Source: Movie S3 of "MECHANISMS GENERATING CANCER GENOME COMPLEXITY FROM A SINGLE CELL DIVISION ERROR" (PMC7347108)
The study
The authors induce chromosome bridges, strands of chromosomal DNA that still join two daughter cells after division, in cultured human cells. They follow the bridges by live imaging and use single-cell sequencing to examine the consequences for the genome.

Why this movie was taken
It is a close-up, representative example of one bridge in interphase, when the daughter cells move about on the culture surface. The cells are RPE-1 (telomerase-immortalized human cells) expressing GFP-BAF (barrier-to-autointegration factor), shown in grayscale; it is used as a sensitive reporter for bridges, and its signal is not compromised when a bridge is stretched. No drug treatment is mentioned for this movie, and the method used to induce this bridge is not stated in the caption. Single panel, spinning disk confocal microscope, 40x objective. Frames are 10 min apart, 22 frames, about 3.7 h in total. No clock or scale bar is printed.

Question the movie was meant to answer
How do the shape, length and signal of the bridge change over time along its different parts, and what becomes of it?

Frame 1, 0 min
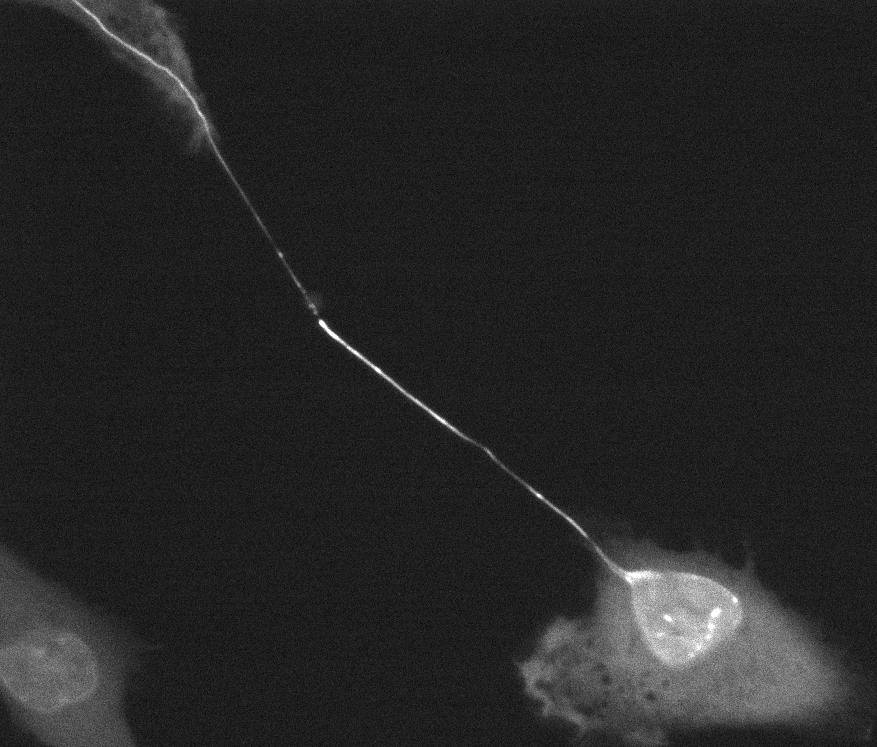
Two daughter cells are still tied together by a chromatin bridge, chromosomal DNA that failed to separate at division and is now being held under tension in interphase. BAF binds double-stranded DNA directly and links it to nuclear envelope proteins, so GFP-BAF marks both the nuclear rim and the bridge. RPE-1 cells crawl using actin and adhesions, and as the sisters move apart the bridge must lengthen, pull chromatin out of the nuclei, or break. Other work from this study implicates actomyosin forces in breakage; the movie tests how one bridge deforms along its length.

The bridge is already long and nearly taut, spanning many nuclear diameters of cell-free space. The nearer daughter's nucleus is drawn to a BAF-rich point where the bridge enters, which suggests that the bridge is pulling on the envelope. The far daughter shows only part of its cytoplasm, and its nucleus lies out of view.

BAF is uneven: strong on the near stretch, then abruptly very weak near the middle, with a thinner, beaded strand beyond. This boundary may be the old midbody, a highly stretched segment, or an existing break; one frame cannot decide. The nucleus's bright BAF foci could mark envelope folds or past rupture sites. The cell in the opposite corner has no visible bridge.

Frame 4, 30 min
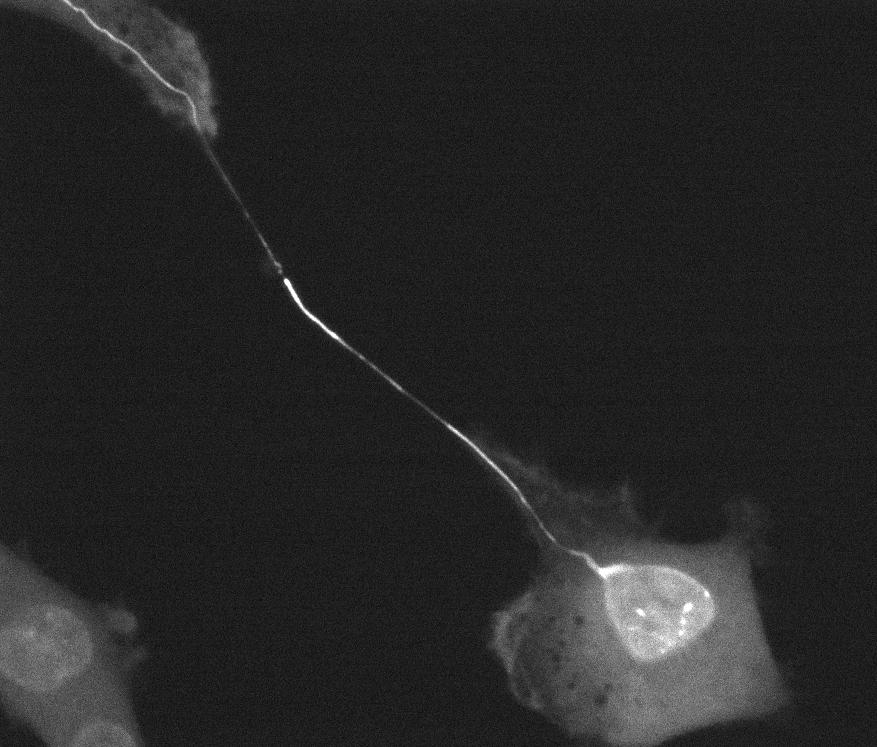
The sisters are not pulling further apart in this interval: the near daughter spreads a thin lamella along the bridge, and its nucleus shifts that way. Protrusion like this is typically actin-driven. Between the cells the bridge bends by about 20°, and from 10 to 30 min this bend stays almost still while the BAF boundary slides past it toward the far cell. A free strand under pull would straighten, so something, probably the culture surface, holds the bridge sideways yet lets it slip. At 10 min the near stretch briefly bows and is straight again by 20 min, so its tension fluctuates. The nucleus keeps its pointed, BAF-rich corner, so its deformation has not relaxed.

The boundary moves fastest in the first 10 minutes. The exposed far stretch shortens by about a quarter, while the near stretch lengthens by less than a tenth. Both sides travel together without recoil, so they remain mechanically coupled, which makes a free broken end less likely and favours a midbody-like junction, though membrane alone could join them. BAF stays concentrated beside this boundary while the middle of the near strand loses about two thirds of its signal, suggesting uneven stretching or chromatin bunching. The nuclear foci barely change, which argues against fresh rupture.

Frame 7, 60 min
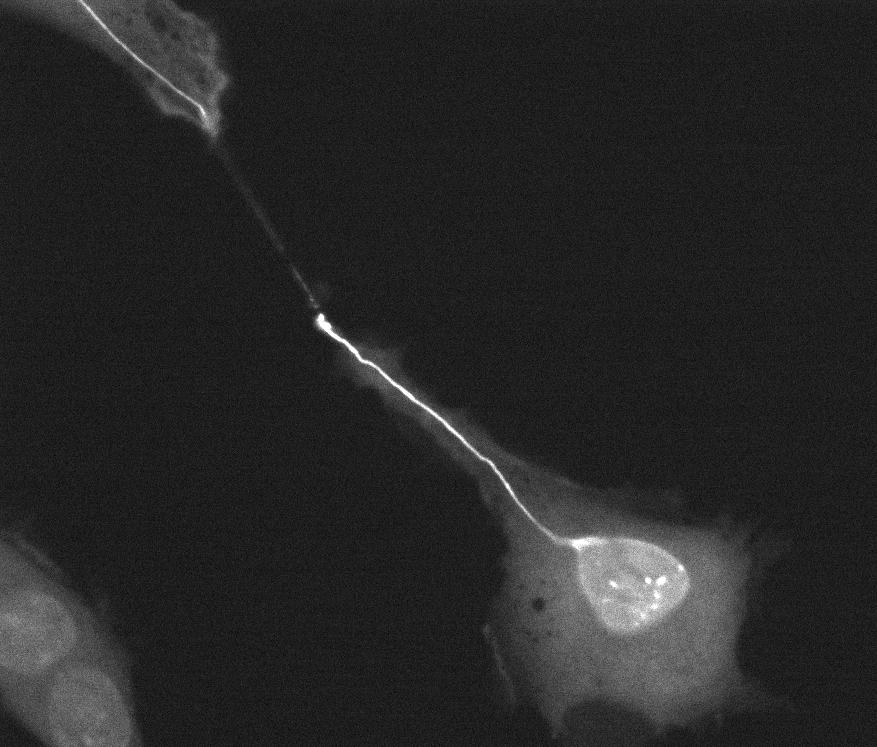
The near daughter now crawls out along its own bridge, and the strand's sliding reverses. Its lamella follows the strand almost to the BAF boundary and its nucleus moves forward, probably through actin-driven protrusion guided by the bridge. BAF returns to the middle of the near strand by 40 min, before that stretch has shortened, so relaxation over a shorter span is not the whole cause; chromatin may have redistributed along the strand, or more BAF may have bound. The near stretch then shortens, by about a fifth overall, turns slightly wavy and becomes more evenly BAF-rich, which fits relaxing, denser chromatin.

The boundary creeps further outward until 50 min. As the lamella reaches the bend, it retreats within 10 minutes to about where the bend was, its BAF gathering into a compact, folded knob. The lamella probably caught the strand or freed it from its hold. The far exposed stretch lengthens by about half and the strand inside the far cell straightens, so the far side is probably pulled. The exposed line looks fainter, but it also looks broader, as if out of focus, so its dimming does not by itself show thinning. The reversal weakens the earlier argument against a break: DNA may have parted at the knob within a membrane tether. The near nucleus stays pointed, so some pull may remain there. A dimmer third cell now touches the near daughter's rear margin.

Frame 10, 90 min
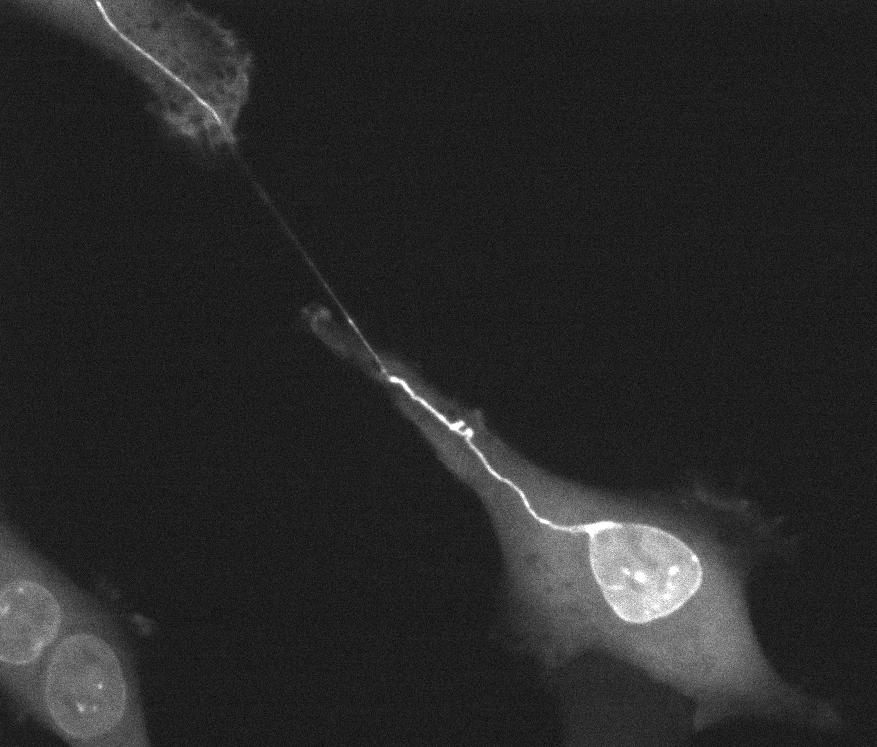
The near daughter appears to be reeling in its side of the bridge while the far side stays pulled tight. The BAF boundary retreats toward the near nucleus, slowly at first and about twice as fast after 70 min, and its stretch shortens by roughly a quarter. The nucleus makes almost no net advance, so the shortening comes from the boundary moving in. This stretch becomes wavy, then folds into a small, bright loop between 80 and 90 min. Elastic recoil alone would not readily make an excess loop, so the near cell probably grips the strand and drags it inward, perhaps by actin flow or actomyosin contraction. Its cytoplasm now surrounds the whole BAF-rich segment, and a lobe of lamella stays behind where the boundary used to be.

The far exposed stretch lengthens by about a third, remaining straight and attached at the boundary. At 80 min the focal plane shifts: the nuclear rim sharpens, a central nuclear focus comes into view, and the exposed strand is narrow and about as BAF-rich as at 0 min. Little BAF had therefore been lost from it until then, and a continuous BAF line favours DNA crossing the boundary over an empty membrane tether. By 90 min its signal has fallen by more than half, though it is again slightly blurred.

The nuclear corner persists beside a slack strand, so its shape is weaker evidence of pull than I suggested earlier; anchored chromatin or a remodelled envelope could hold it. The dim third cell spreads along the near daughter's rear.

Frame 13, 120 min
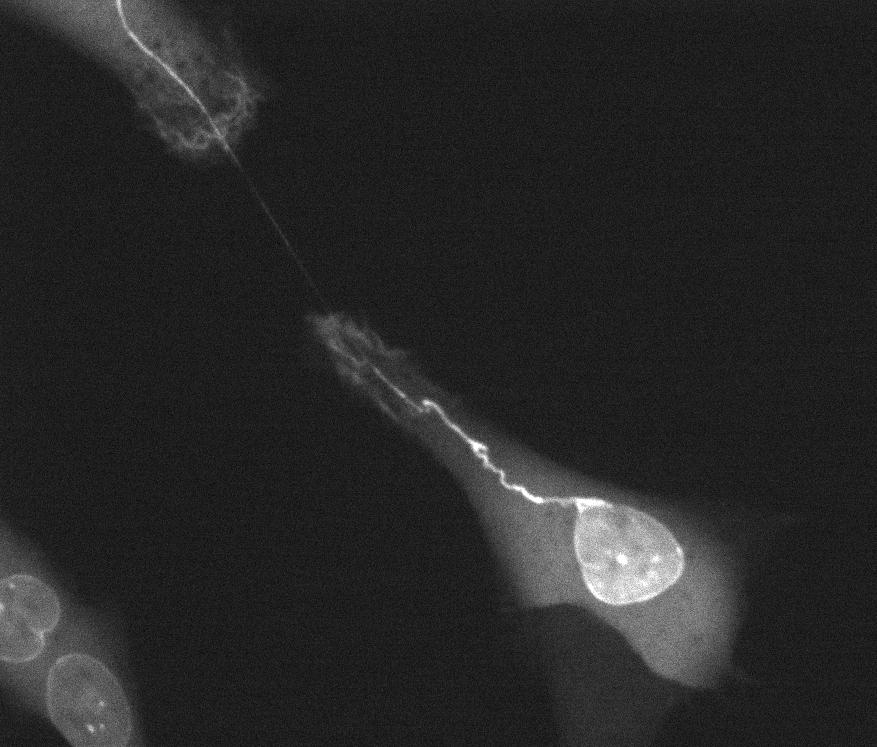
The near daughter now moves bodily toward its sister while still drawing the bridge inward. Its rear tail retracts and its nucleus advances mainly between 100 and 110 min, when the strand beside the nucleus crumples into zigzags. The near stretch shortens by more than a quarter, because the nucleus approaches and the BAF boundary keeps retreating. Rear retraction usually needs actomyosin contraction, but the slack strand could buckle passively. The dim third cell fills the hollow behind the retracting rear. In other cells contact makes a cell collapse its protrusions there and migrate away (PMC4761371), so this neighbour, as well as the bridge, may be steering the near daughter.

The lamella also broadens around the strand beyond the boundary, shortening the exposed gap. There the strand becomes more BAF-rich by 110 min, then bends sharply at the boundary, so tension has probably fallen behind the lamella's front. BAF beyond the boundary again favours DNA crossing it.

The gap remains spanned by a straight line that is now truly thin: in focus at 100 min it carries less than half its 80 min BAF signal, and by 120 min less than a third. At the far cell's margin the strand kinks at 110 min and is straight again at 120 min, suggesting fluctuating pull. The near nucleus keeps its corner and shows no new rupture-like focus.

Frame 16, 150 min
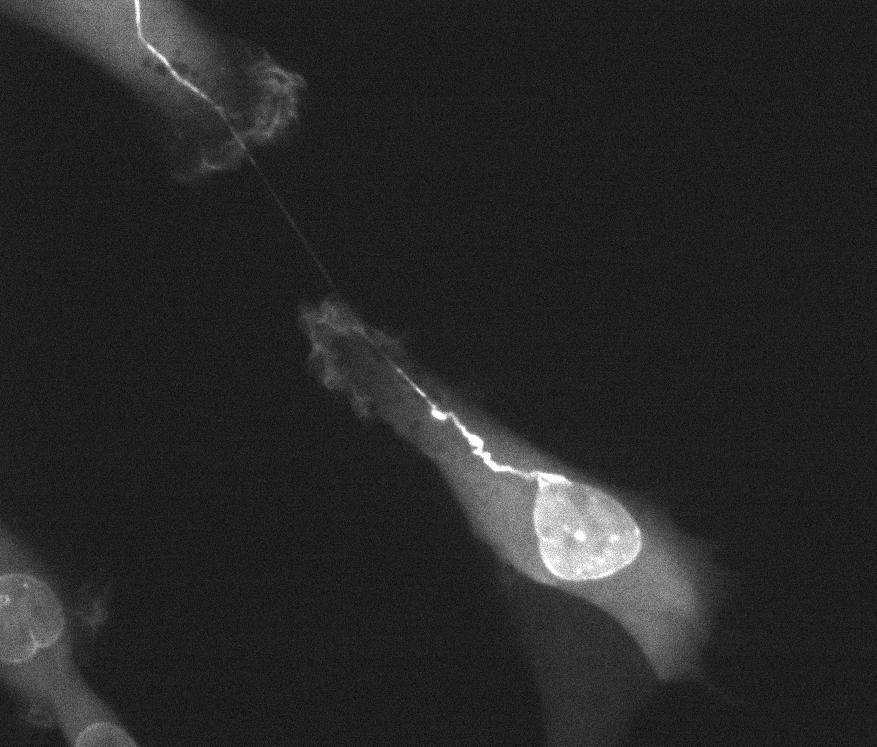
The near daughter keeps crawling up its bridge, gathering its slack chromatin into clumps while the middle stays stretched. Its nucleus advances slowly, then fastest after 140 min, as its rear edge pulls in. The BAF boundary hardly moves over the substrate, so the near stretch shortens by about a third mainly because the nucleus approaches. The strand grows thicker and more BAF-rich, which fits folding and bunching, though extra BAF binding is possible.

At 140 min the thin strand slips to the lamella's flank and runs straight to the boundary. Pull that the lamella's front had been bearing can now reach the boundary. There the BAF-rich strand overhangs as a hook, then compacts to a knob; a hairpin fold is likely, a loose broken end possible.

The far daughter's strand bends only gently at 140 min, with no sign of lost tension, but its bright part ends further inside the ruffling lamella. The link fades beside that cell, yet a faint straight line still spans the gap and is clearer again at 150 min, so no complete break is evident.

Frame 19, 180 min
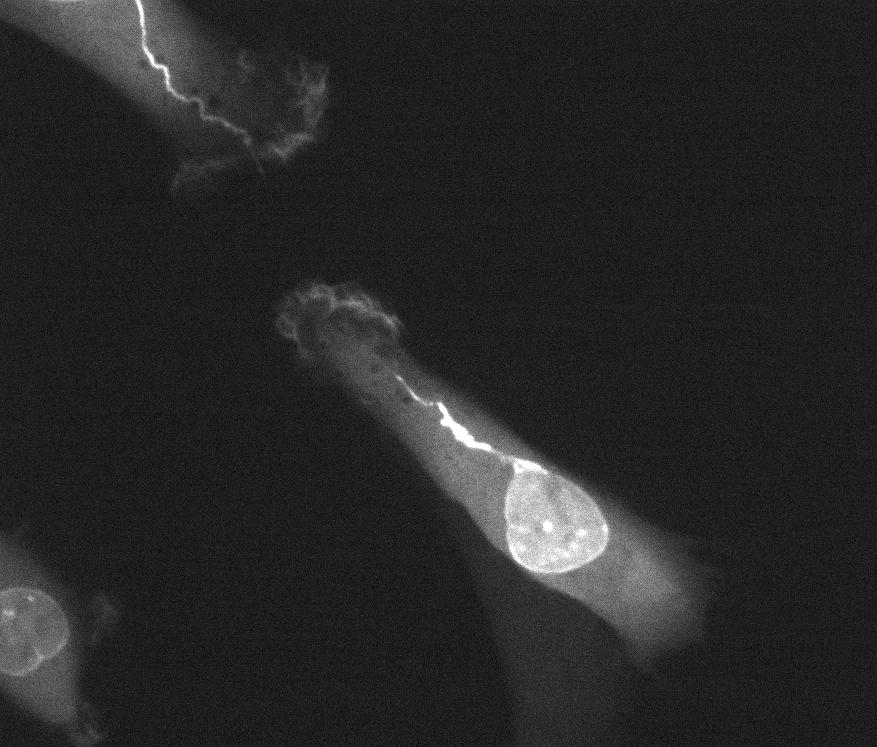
The bridge has probably broken, with the last visible link lost between 170 and 180 min. The exposed line was intact, though faint, at 160 min and about half as strong at 170 min; at 180 min it is gone. In the same 10 minutes the far daughter's strand, until then fairly smooth, crumples into zigzags and ends in a short stub at the lamella's edge. Loss of signal alone could be over-stretching below detection, but the simultaneous slack favours lost tension. The gap between the lamellae narrows, so sisters simply crawling apart is an unlikely cause; local pulling on the strand at either lamella, perhaps by actomyosin, fits better.

The near side changes first. At 150 min its thin segment could be followed beneath the lamella to the exposed line; at 170 min it kinks and ends bluntly well behind the lamella's front. Its tension had therefore probably fallen, possibly through a break beneath the lamella. The far strand was still straight and BAF-rich past its own margin then, so the remaining line may have been held by the lamella or the surface. The near hook has merged into the dense clump, making a hairpin fold more plausible than a broken end there.

Each daughter retains a BAF-coated stump, without dramatic recoil. The near nucleus keeps its corner, supporting a shape held without bridge tension.

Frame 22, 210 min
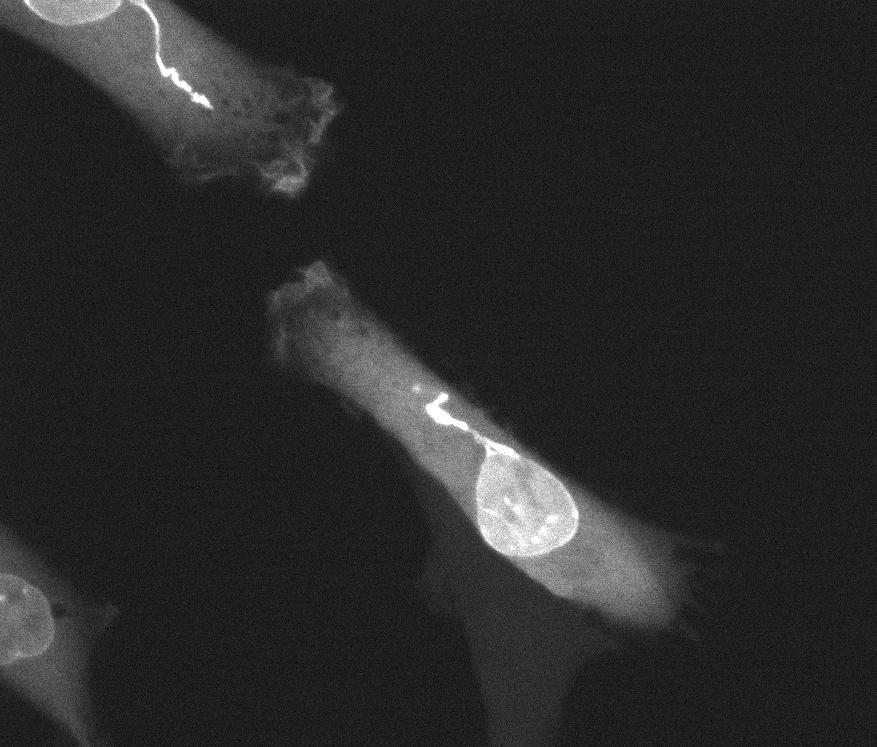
The bridge is now functionally severed, and each daughter holds its broken chromatin as a slack stump. Most of the retraction comes within 10 minutes: by 190 min the near daughter's thin segment has vanished, leaving a small, BAF-positive focus beyond the clump, while the far strand pulls back from its lamella's edge and bunches at the tip. The far stump then retracts more slowly and thickens. This delayed shortening, as the lamellae draw closer, strongly supports lost tension rather than a stretched link too faint to detect, and amends my impression that the ends barely recoil. Elastic chromatin relaxation probably combines with inward actin flow.

The focus persists, so it could be a detached DNA fragment or a bead on an undetectable thread. The near clump folds into a hook as the nucleus advances. Its thin neck and the pointed nuclear corner remain, so chromatin and envelope have not been reabsorbed. The study's sequencing links broken bridges to genome rearrangement, but this movie cannot show DNA damage or repair.

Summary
A chromatin bridge ties two crawling daughters together, and their motility loads it unevenly. At 0 min GFP-BAF marks a nearly taut strand with an abrupt drop in signal near the middle. Until 50 min this boundary slides toward the far daughter past an almost fixed bend, so the bridge is probably held at the culture surface there. By 60 min the near daughter has spread along its bridge and the sliding reverses; from then to 150 min it gathers its BAF-rich stretch into waves, zigzags and clumps. That stretch ends up less than a third of its starting length. Over the same period the faint segment beyond it lengthens by roughly 60%, although the near nucleus makes a net approach to the far daughter, while a third cell crowds its rear. Local inward pulling therefore probably outweighed separation of the cells; the study implicates actomyosin, but this movie does not show it. Between 170 and 180 min the faint link disappears as the far strand goes slack, so the bridge has probably broken by then. By 210 min each daughter holds a retracted, BAF-rich stump, while the lamellae have drawn closer and the far nucleus has come into view.

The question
The movie answers this partly. Shape and length are clear: the near stretch goes from straight (0 min) to wavy (60 min), zigzagged (120 min) and clumped (150 min), shortening and becoming more BAF-rich. The middle looks dim from 50 to 70 min partly because it is out of focus; in focus at 80 min it is about as BAF-rich as at the start. It then thins truly, to about a quarter of that signal at 150 min, still spanning the gap. The far strand kinks briefly at its cell's margin at 110 min, but crumples along its length only at 180 min, then shortens into a thick stump by 210 min. Severing is well supported by loss of the link, slack and retraction on both sides. The exact break site and time are not resolved: the near side already looks discontinuous under its lamella at 170 min, and the thinnest segment nears the detection limit. Force generation, DNA continuity and damage cannot be read from BAF alone.

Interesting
1. The bridge breaks while the cells converge. Gripping and reeling by one daughter may overstretch the middle; the neighbour at its rear may also drive the approach. Confidence is moderate: the lengthening is measurable, its cause inferred. Test: image actin, myosin and adhesions with the bridge, block myosin locally, and compare isolated pairs.

2. The near nucleus keeps its pointed, BAF-rich corner after its strand slackens and the bridge breaks. Anchored chromatin or a remodelled lamina could hold the shape. Confidence is high in the persistence, low in the mechanism. Test: image lamins and emerin, follow for longer, and cut bridges by laser to time any relaxation.

3. A small BAF-positive focus remains beyond the near stump from 190 to 210 min. It could be a detached DNA fragment, which might be lost or form a micronucleus, or a bead on an invisible thread. Confidence is low. Test: label DNA, track the focus through the next division, then use correlative electron microscopy or single-cell sequencing.

